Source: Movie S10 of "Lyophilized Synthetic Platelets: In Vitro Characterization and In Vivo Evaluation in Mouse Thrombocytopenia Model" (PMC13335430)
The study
The authors freeze-dry a liposome-based synthetic platelet carrying peptides that bind von Willebrand factor (VWF), collagen and activated platelets (Lyo-SP), and test it in human plasma and blood and in mice.

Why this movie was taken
It belongs to a set of three whole-blood microfluidic runs: healthy blood, platelet-depleted blood, and platelet-depleted blood plus Lyo-SP. By its caption and the text order, this is platelet-depleted human blood without Lyo-SP (about 20,000 platelets per µL, against about 200,000 in healthy blood; haematocrit about 40%). The file number leaves some doubt: it could be the run with Lyo-SP. Platelets are labelled with Calcein AM (green). Blood flows through a collagen-coated BioFlux channel with soluble VWF at 60 dyn/cm², in runs described as 10 min long. Single fluorescence view; no clock or scale bar is visible in the frames supplied, and frame interval and scale are not stated.

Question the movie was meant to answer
How much do labelled platelets accumulate on the collagen-coated surface under flow, where, and how does this change with time?

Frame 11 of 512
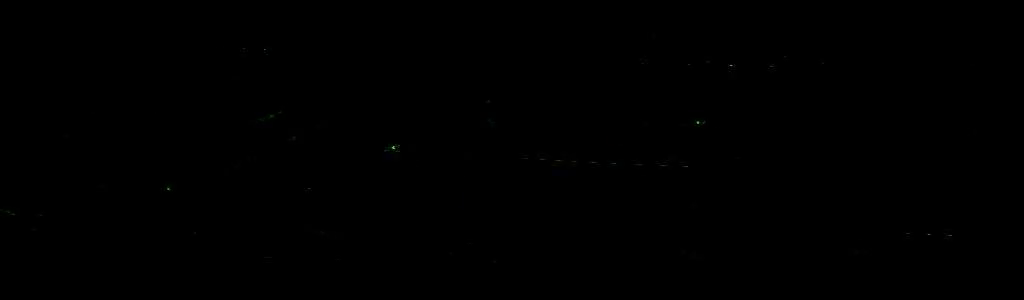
Platelets in flowing blood are being tested for their ability to catch a collagen wall at 60 dyn/cm², an arterial-range shear stress. From other work, soluble VWF binds the collagen and shear exposes its A1 domain, which platelet GPIbα grips with fast, reversible bonds. These slow the cell until GPVI and α2β1 engage collagen, and activated αIIbβ3 then holds it firmly and recruits further platelets. Red cells, unlabelled here, normally crowd the channel centre and push platelets toward the wall. Calcein AM is retained and fluoresces in live, esterase-active cells, so the signal reports where platelets are, not whether they are activated.

The run asks how much of this adhesion survives when platelets fall about tenfold. It carries only the Calcein signal, whereas a companion run of the same paper shows a second label that builds up with the platelets, probably Lyo-SP, so this is most likely the depleted blood without it.

At this early point the surface is nearly bare. Only a few compact bright spots, probably single platelets or very small groups, could be attached, and one frame cannot show that they are stationary. Several rows of evenly spaced faint dashes are probably single platelets in transit, each recorded repeatedly within one frame, rather than cells strung along VWF. No aggregate is visible, so platelet delivery and first capture probably limit the system now.

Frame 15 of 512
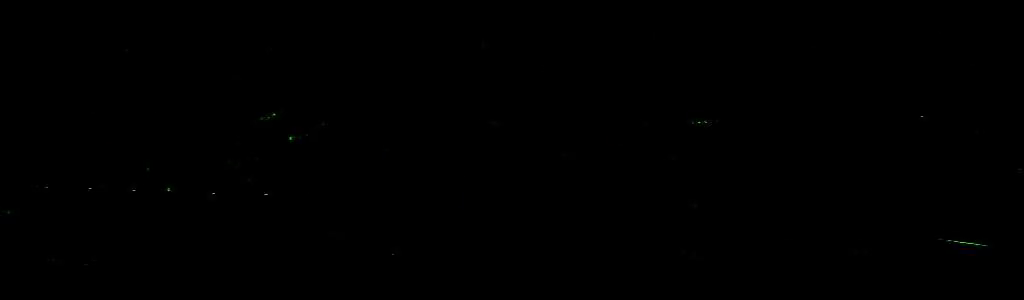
Platelets are now shown to attach, but the bonds are uneven: some hold while at least one is lost. Several of the early bright spots stay in place while the rows of dashes change completely from frame to frame, which supports the earlier reading of captured versus passing cells. One of the brightest platelets, near the middle-left, is still present one frame later but gone by the end, most likely detached or carried off by flow. Reversible GPIbα–VWF tethering that never matured into integrin-held adhesion would explain this.

Elsewhere, a faint site brightens, and another gains small spots along the flow axis. These could be new captures beside held cells, although one cell shifting during the exposure would look similar.

Dash spacing varies several-fold between tracks. If the exposures match, the closely spaced track is a slower platelet, probably nearer a wall. Net coverage has barely changed, so scarce arrivals and unstable capture both probably limit growth.

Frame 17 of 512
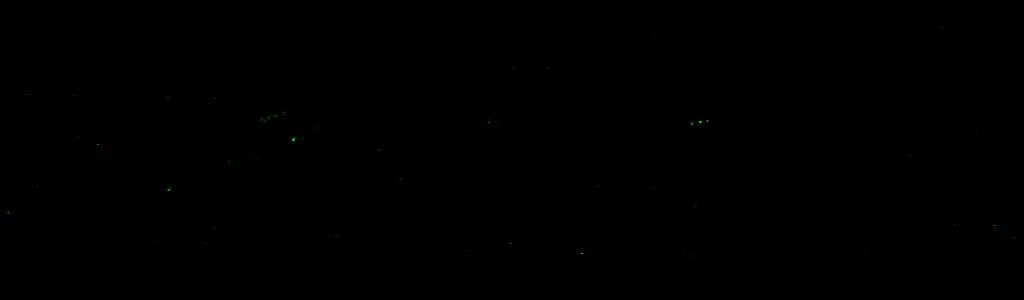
Platelet adhesion stays in a turnover state: a few cells hold, most pass, and net coverage does not visibly grow. The slow, closely spaced track from the last interval is gone one frame later and leaves no bright cell along its path, so even a platelet that was probably near a wall did not arrest there. Several captured platelets keep their places, which suggests multivalent or maturing bonds, perhaps through GPVI and integrins.

One held platelet in the left part of the field creeps slightly rightward over both steps while a neighbouring held platelet stays fixed, so field drift is an unlikely cause. This fits slow translocation, with GPIbα–VWF bonds releasing at the rear and re-forming ahead, although the shift is small. In the small group just upstream, assuming flow is rightward, the brightest spot is lost and another appears farther along. It may have slipped or been replaced. No aggregate has formed.

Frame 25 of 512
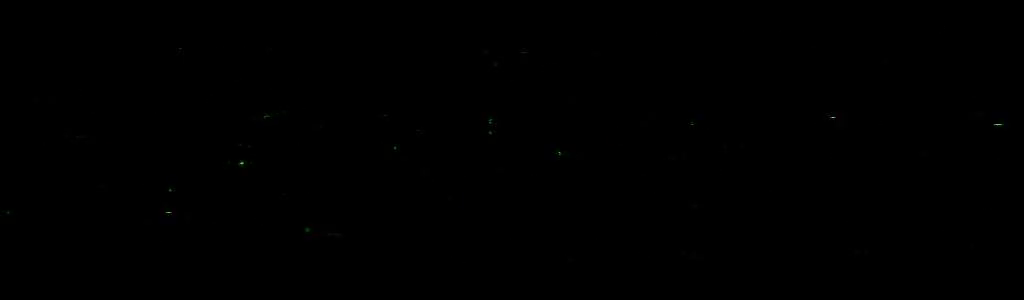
Capture and loss now run side by side, so the surface gains new holds with at most slight net growth. The sharpest loss comes first: the small group of bright spots farther downstream, which had been lining up along the flow, is reduced to a dim trace at frame 18, so even neighbouring platelets were not yet firmly tied to the wall or to one another.

Two platelets attach in the left part of the field. One is held beside a faint site from frame 19. The other arrives abruptly at frame 21, and both remain through frame 25. Such stops fit GPIbα–VWF tethers that last long enough for collagen receptors or integrins to engage, though this movie cannot show which bonds hold.

Another platelet slips a short way rightward around frames 20–21, then stays put. The bright platelet beside the original small group, probably the one seen creeping earlier, also shifts rightward before vanishing between frames 21 and 22. Translocation can therefore end in arrest or be followed by loss, and the shared direction supports rightward flow.

A spot just downstream of the frame-21 arrival is present at frames 23 and 24 and only a faint trace at 25, so that held platelet has not yet stably recruited a neighbour. No large aggregate has formed.

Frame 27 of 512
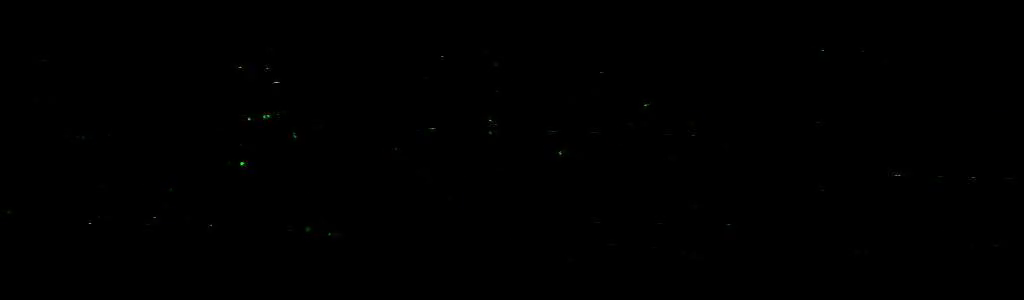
Capture now edges ahead locally, with the new holds tending to form where platelets or faint residual signal already sat, while grip elsewhere stays uncertain. In the left part of the field, two platelets replace a faint smear at frame 26 and hold their positions at frame 27, when another bright spot appears just upstream. A held platelet below them grows brighter without moving. It may have gained a neighbour, though a change in focus would look similar. Adherent platelets or VWF-rich collagen could each favour such local capture, and Calcein cannot tell them apart.

Farther downstream, a platelet arrests on bare surface and stays for both frames. Another arrives beside the new pair but creeps rightward while its neighbours stay fixed, consistent with translocation on GPIbα–VWF bonds.

Two previously held spots dim to traces at frame 27. One dim frame does not establish detachment, because both keep a residue in place and brief changes in height or focus would look the same. A compact spot also reappears just downstream of the platelet captured at frame 21, where a spot sat at frames 23–24, so that place is being revisited although stable capture is untested. The deposits remain tiny and scattered.

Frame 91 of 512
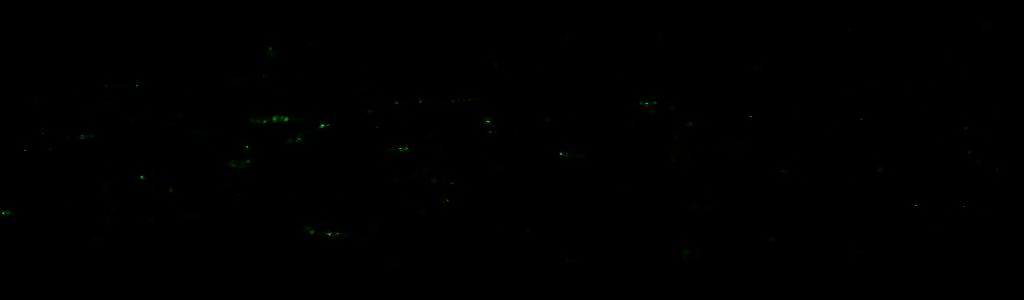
Platelet capture now outpaces loss, and the surface begins to build small deposits: the covered area grows between three- and fourfold over this interval. In the left part of the field, the pair captured at frame 26 becomes a short row of platelets along the flow axis by frames 38 to 48. The lowest site, tested by passing platelets before frame 27, also stays occupied and lengthens. Held platelets probably slow and catch arrivals in their wake, with αIIbβ3 bridging through VWF or fibrinogen. New sites are seeded too: one just downstream of the main row is present by frame 48 and persists, with others by frames 70 to 80.

The system then rearranges in a single step. Between frames 71 and 72 the main row swings from slanted to nearly flow-aligned and shifts downstream, losing roughly a fifth of its signal. In the same step, a separate line of platelets appears on bare surface farther downstream, spread along the flow, and it persists to frame 91. Independent captures would hardly fill a line at once. A VWF or collagen strand already carrying platelets, released, swung over or laid down by shear, is a likelier guess, though no strand is labelled.

Growth remains reversible elsewhere. The platelet that brightened at frame 27 is reduced to a dim patch by frame 38, so any gain there did not last. Most of the surface is still bare, especially downstream.

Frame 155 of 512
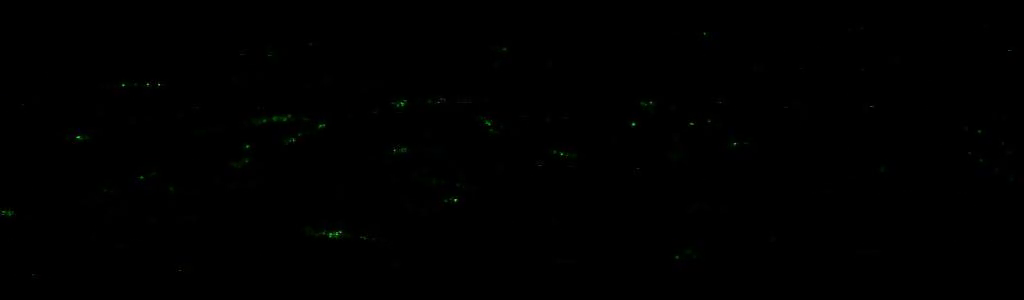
Platelets keep accumulating, mainly by seeding new sites and slowly enlarging a few old ones, so capture still outpaces loss without producing a large aggregate. Toward the upstream end, a compact platelet site brightens by frame 112 and holds, while the spots above it become a short row along the flow. Near mid-field, a thin, sparse site thickens into a small cluster by frame 123 and persists. Farther downstream, one platelet caught by frame 102 stays put, and another site is occupied by frame 155, so capture is spreading into surface that was nearly bare.

The lowest row becomes more compact and crowded, with spots just downstream, which fits held platelets catching cells in their wake, probably through αIIbβ3 bridges. Growth is not universal: the central deposit brightens at frame 102 but then dims, and an upstream site fades by frame 155. Loss, rearrangement or bleaching could explain these. Fast transit tracks still pass without stopping, so platelets arrive but many are not captured.

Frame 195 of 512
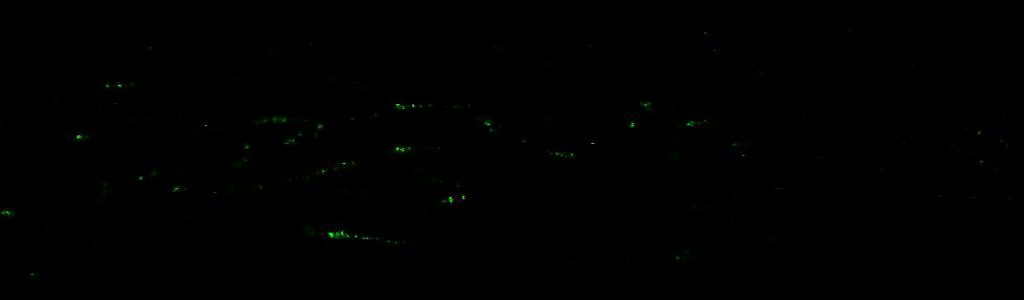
Platelets now accumulate mostly in strings, so capture is being guided along lines rather than spread at random. The lowest deposit keeps a bright core and extends a downstream tail, beaded by frame 162 and longer by 182. Most tail beads creep downstream before they settle, and the line persists meanwhile, which fits platelets translocating along it on GPIbα–VWF bonds.

A second string appears on nearly bare surface in the left part of the field, and it appears almost at once: nothing is there at frame 172, while at 173 beads already lie along much of its eventual length, and a held platelet at its upstream end gives way to a pair slightly farther downstream. The gaps then fill and shift through 182 to 195. It runs obliquely to the flow and the tail tilts the other way, so simple wake capture is not enough. Such a sudden line suggests that a strand of VWF or collagen, perhaps already carrying platelets, came to rest on the wall. Neither is labelled, so this is a guess.

The flow-aligned row in the upper mid-field, laid down earlier, brightens again by frame 195 as fresh platelets occupy it.

The upstream row noted at frame 155 loses its downstream spots by 168, so that gain was partly transient. The downstream half remains sparse.

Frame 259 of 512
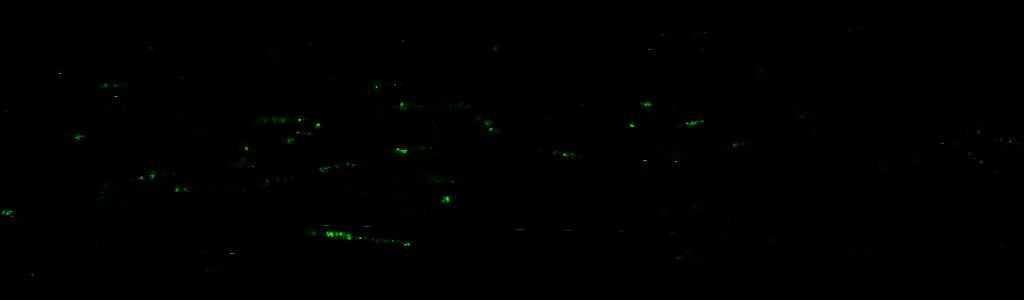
Platelet accumulation now favours compact deposits, while the loosest strings thin. In the lowest deposit, the upstream edge stays fixed while the core lengthens downstream by frame 206 and becomes more crowded by 227 to 259. Arrivals therefore seem to be held on the sheltered side of adherent platelets. Integrin αIIbβ3 bridges, perhaps reinforced by locally released ADP and thromboxane, would explain this, but Calcein does not report activation. Several small clusters beside and downstream of it also brighten, so this deposit is not alone in consolidating.

The tail changes its behaviour. A bright spot slides past its end at frames 212 to 216 and is lost, and a platelet then occupies the tip from about frame 228. After roughly frame 240 this tip platelet and the bead upstream of it stop and begin to creep back toward the core, against the inferred flow. Drag cannot do this, so something in the deposit is probably pulling them, with platelet contraction the leading guess.

The oblique string loses much of its upstream part, leaving a shorter beaded segment, and the upper mid-field row also dims, probably through detachment of weakly held cells. A small slanted row farther downstream brightens by frame 216, and its downstream bead likewise moves up toward the rest. Transit tracks still cross the largely bare downstream surface, so delivery alone does not ensure capture.

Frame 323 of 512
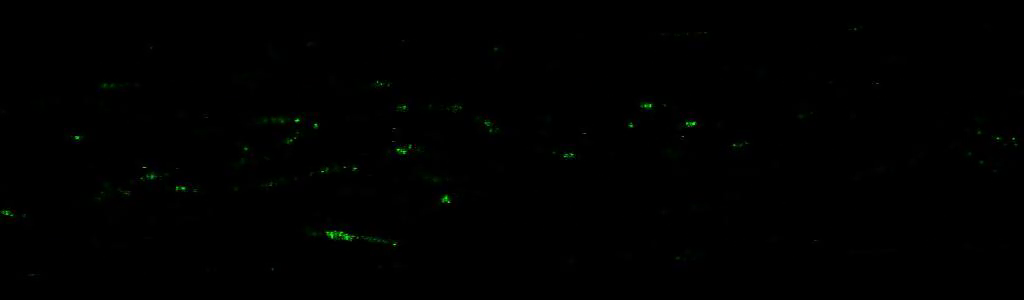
The main platelet deposit now tightens rather than lengthens. Its upstream edge stays anchored and its core gains signal, while the whole tail draws in: the tip platelet moves steadily upstream, the bead behind it does the same, and they keep their order, shortening the tail by roughly a quarter. This retreat runs against the inferred flow, so drag or translocation cannot explain it, and because the same beads can be followed all the way, loss of end platelets does not explain it either. Platelet actomyosin pulling through αIIbβ3 on VWF or fibrin(ogen) strands is the best guess. From other work, platelet deposits grown on collagen shorten by platelet contractility, shown there after flow was stopped (PMC9192180). Slow elastic recoil of a strand remains possible.

The small slanted row farther downstream also becomes more compact. Meanwhile, the oblique string refills upstream by frame 323, suggesting that its adhesive track survived earlier losses. The mid-field cluster thickens by frames 291–302 and persists; the spot beside it at 323 is untested. Far downstream, a bright platelet or small group arrests around frame 288 and holds. Covered area still grows by about a quarter, but most downstream surface stays bare, so accumulation remains local.

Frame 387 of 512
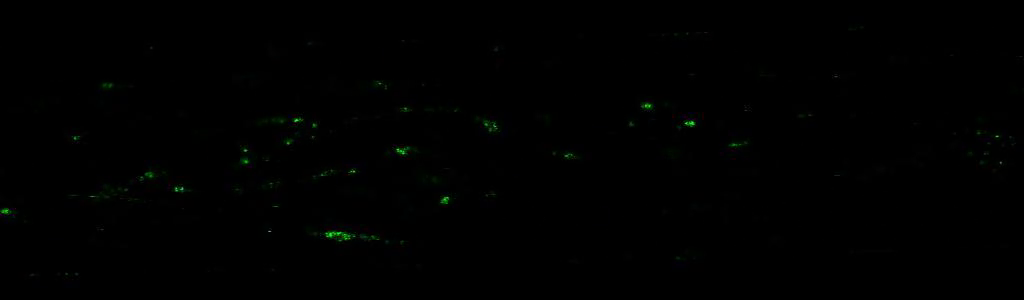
Platelet accumulation slows almost to a plateau, with covered area rising only a few percent as local captures roughly offset losses. The main deposit keeps contracting beneath this exchange. Its core holds an anchored upstream edge, while the beads along the tail continue to draw in toward it. The bright tip platelet dims around frame 344, but a fainter bead remains at its place and continues on the same upstream path. From about frame 346, new platelets settle beyond it, sliding downstream at first, so the tail briefly looks longer. By about frame 365 the outermost held bead has reversed and is being drawn in as well, and scattered beads remain there at 387. The re-extension is therefore fresh capture on a persisting adhesive line, perhaps VWF, and not relaxation of the older tail. Each bead sliding first and retreating later fits a platelet that translocates, becomes firmly linked and then is pulled, although activation is not reported here.

The oblique string again shows a gap in its middle, and the upper mid-field row dims to about half after losing a bright cell near frame 340. Gains occur at occupied sites: the cluster at that row's downstream end brightens by frame 376 and persists, and a diffuse site in the left part of the field roughly doubles. The downstream surface remains mostly bare.

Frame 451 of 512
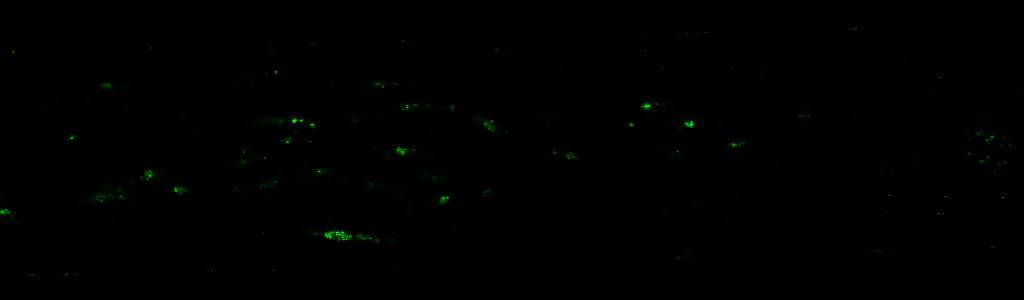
Platelet accumulation creeps up slowly, and what distinguishes the sites now is how well they hold and whether they tighten. The main deposit's core keeps its upstream edge, near-constant length and crowding, probably because its platelets share many αIIbβ3 bridges and shelter one another. Its tail keeps drawing in: the inner beads move steadily toward the core, the outer bead follows them, and a late arrival beyond the end at frames 411–418 is swept off before it can join.

Other sites tighten too. The two ends of the upper row move toward each other, one with and one against the flow, which neither drag nor field drift can produce, so platelets probably pull on a shared strand. In the loose far-downstream patch, the brightest member moves upstream toward its neighbours, and new spots appear among them.

Sparse sites lose cells instead. The platelet at the oblique string's downstream end creeps upstream while flickering, and is gone by 440. A platelet below the upper row brightens at 398 and vanishes between 423 and 424, while an upstream pair fades. Bleaching may add to the dimming, but the core's sustained brightness and these abrupt losses favour detachment. A bright arrival in the far-downstream patch at 430 is gone by 440, so landing beside held platelets does not secure capture.

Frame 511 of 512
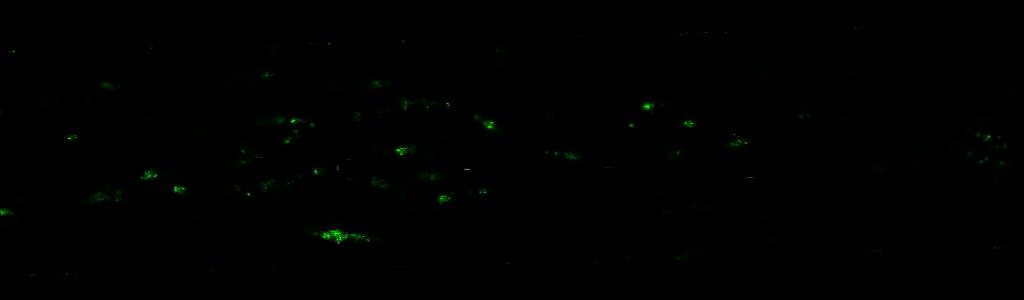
The system ends with the main deposit still tightening and with other sites still gaining platelets, so growth is slow but not finished. The main deposit's upstream edge stays nearly fixed while the core's downstream edge and the tail beads creep upstream, shortening the whole by roughly a sixth. The gap between core and tail becomes less distinct, and spots appear along the core's flank. Several deposits elsewhere keep their places, so drift is unlikely. Platelet contraction through αIIbβ3 links is the likeliest cause, because tail beads can be followed inward and their total signal moves into a denser core, although strand recoil cannot be excluded. The tail of the deposit receives few lasting newcomers now.

Covered area rises by about a tenth. The cluster at the upper row's downstream end stays firmly occupied and brightens, as does the small site below it, already held before this interval. The upper row regains platelets along its middle while its downstream end moves farther upstream. A diffuse patch between the oblique string and the mid-field cluster also strengthens, and compact sites in the left part of the field gain signal.

Transit tracks still pass over mostly bare surface, so flow and supply continue. This scattered, limited coverage fits platelet depletion.

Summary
Platelets in flowing blood must grip the collagen wall before shear carries them off. From other work, GPIbα–VWF bonds slow them, collagen receptors arrest them, and αIIbβ3 links them together. Early on (frames 11–27), the surface is nearly bare: a few platelets hold, some creep downstream, some are lost, and most pass as dashed transit tracks. From about frame 27 to 155, capture outpaces loss, and scattered sites become small rows and clusters. Two lines of platelets appear almost at once, a flow-aligned row between frames 71 and 72, when an existing row also swings toward the flow, and an oblique string between 172 and 173. The main deposit builds downstream from a site already occupied at frame 21, and its tail grows to about frame 235. From about frame 240 to the end, the tail's beads draw steadily back toward the core, against the flow. New beads landing beyond the tip near frame 346 make it look longer for a while, then they retreat as well. After about frame 323 accumulation slows but does not stop. If the movie spans the whole 10-minute run evenly, each frame is about 1.2 s, but no clock confirms this.

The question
Labelled platelets accumulate sparsely, as isolated spots, strings and small clusters, with one larger elongated deposit. Above a fixed brightness they cover about 0.04% of the field at frame 27, 0.25% at 155, 0.46% at 259, 0.56% at 323 and 0.7% at the end, so growth slows without reaching a true plateau. About four-fifths of the covered area lies in the upstream half of the field, assuming rightward flow, which the downstream creep of newly caught platelets supports. Passing platelets are seen to the end, so the slowdown is not simply loss of flow.

The companion runs help to settle the sample. At the same threshold, Movie S9 ends near a quarter of its field covered and Movie S11 near an eighth. S11 also carries a second label that accumulates with the platelets, probably Lyo-SP, while this movie has none. This is therefore most likely depleted blood without Lyo-SP, and S9 probably healthy blood. Exposure, display scaling and magnification may differ between files, so the ranking is firmer than the ratios, and each condition is one run.

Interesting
First, whole lines of platelets appear within one frame step (72 and 173). Independent captures would hardly do this, so a VWF or collagen strand that already carried platelets, or that settled onto the wall, is likely. The timing is clear; the cause is a guess. Label VWF, image collagen by reflectance, and block A1–GPIbα.

Second, deposits shorten against the flow. The main tail's beads retreat in order for more than 250 frames, the upper row's two ends converge, and the far-downstream patch tightens, while several other sites stay fixed, which rules out simple drift. Platelet contraction is the leading explanation: from other work, platelet deposits on collagen contract once flow is stopped (PMC9192180), and myosin IIA drives platelet traction and clot contraction (PMC10877441). Strand recoil remains possible. Confidence in the motion is high, and in the cause moderate. Test with blebbistatin, αIIbβ3 blockade and labelled VWF.

Third, platelets cross bare downstream surface without stopping while occupied sites gain cells. Capture efficiency, and not only delivery, may therefore limit growth; patchy coating or local activation could explain it. Confidence is moderate. Map the collagen, reverse flow, and add calcium or P-selectin reporters while varying platelet count.

